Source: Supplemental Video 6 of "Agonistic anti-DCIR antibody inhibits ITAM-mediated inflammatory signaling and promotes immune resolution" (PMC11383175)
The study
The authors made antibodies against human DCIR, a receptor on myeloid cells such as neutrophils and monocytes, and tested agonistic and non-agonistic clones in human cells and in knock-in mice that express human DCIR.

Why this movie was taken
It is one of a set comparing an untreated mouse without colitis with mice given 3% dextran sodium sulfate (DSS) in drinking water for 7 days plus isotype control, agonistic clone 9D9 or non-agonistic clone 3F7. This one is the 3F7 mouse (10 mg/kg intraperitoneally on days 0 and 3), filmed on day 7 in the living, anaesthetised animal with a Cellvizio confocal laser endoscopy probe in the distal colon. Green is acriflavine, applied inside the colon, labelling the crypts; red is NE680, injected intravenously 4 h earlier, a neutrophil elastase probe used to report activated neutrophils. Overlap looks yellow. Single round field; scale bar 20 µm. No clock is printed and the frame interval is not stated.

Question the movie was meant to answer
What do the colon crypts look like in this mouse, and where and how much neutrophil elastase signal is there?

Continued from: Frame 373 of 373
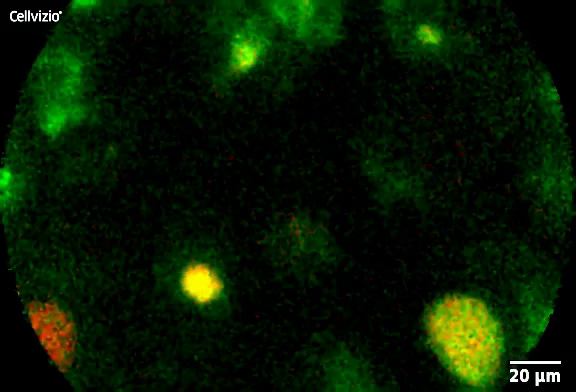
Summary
The colon's crypt epithelium normally separates gut bacteria from the lamina propria. DSS damages that barrier, and in DSS colitis generally, neutrophils enter the mucosa and crypt lumens and release elastase, whose faecal activity tracks severity [PMC7039808]. DCIR can restrain myeloid cells, but 3F7 binds it without agonism.

The movie surveys roughly 0.75 mm of such mucosa, sliding one way under the probe. It has no clock, so times are frame numbers. At frame 1, compact elastase foci sit in hazy acriflavine patches beside an acriflavine-poor body. Through frames 13–106 the tissue slides and is mildly compressed or sheared (about 34–100), exposing more deposits. Frames 129–156 bring large mixed-dye bodies close to a probable crypt with a slit-like lumen. Frames 181–237 show burden graded between neighbours. The densest cluster appears at 278, further acriflavine-poor bodies at 290–348, and both loaded and lightly loaded sites remain at 373. Deposits moved with the tissue; no neutrophil migration, elastase release or clearance was demonstrated. At the 9–50 frames per second of such endoscopes [PMC5803490], the whole movie lasts under a minute, too short to judge migration. Most brightness changes follow field position: deposits dim toward the middle and recover toward the margin.

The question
The movie answers it partly. Crypts are poorly defined, mostly hazy patches without the dark-centred acriflavine rings seen in the untreated mouse's movie; the best crypt-like structures, with slit-like centres, are at frames 145–156 and 290. Focal depth may contribute, because the 9D9 movie shows dark-centred crypts early but hazy patches late. Elastase signal is strong but patchy: compact foci within acriflavine haze (1, 106), crypt-sized mixed-dye bodies (156, 278, 373) and acriflavine-poor bodies (13, 314, 348), beside tissue with almost none. Bleed-through is not the cause, since saturated acriflavine at 228–245 carries almost no probe signal. Most strong signal is therefore probably in crypts, but luminal plugs or wall infiltrate cannot be excluded. A typical frame holds about five elastase deposits, against about three in the isotype movie and none in most 9D9 frames. In these single movies 3F7 thus shows no sign of protection, but one movie per mouse and unknown display scaling prevent a firm comparison.

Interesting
1. Several smooth, crypt-sized bodies are elastase-rich but acriflavine-poor, without a stained rim (frames 13, 314, 348). Exudate may seal crypts from topical dye, or their epithelium may be lost. Moderate confidence: the isotype movie has similar acriflavine-poor bodies and the untreated one shows only scattered grain, but chow fluoresces in the gut under deep-red excitation [PMC10075996]. Test: image DSS mice on chlorophyll-free chow with and without NE680, then stain the same sites for Ly6G and EpCAM.

2. Heavily loaded crypts lie within tens of micrometres of lightly loaded ones (156, 237, 290). Barrier failure or neutrophil entry may be decided crypt by crypt. The patchiness is clear; its cause is a guess. Test: map elastase over wide areas against epithelial leak, bacteria and local chemokines, with depth stacks to exclude focal effects.

3. Some elastase-rich deposits have acriflavine-rich cores (66, 106, 348). Since acriflavine binds nucleic acids, these may be packed dying cells or extracellular DNA traps. Low confidence, because pooled dye would look similar and can concentrate without elastase (237). Test: stain for citrullinated histone H3 and cleaved caspase-3, and see whether DNase removes the core.

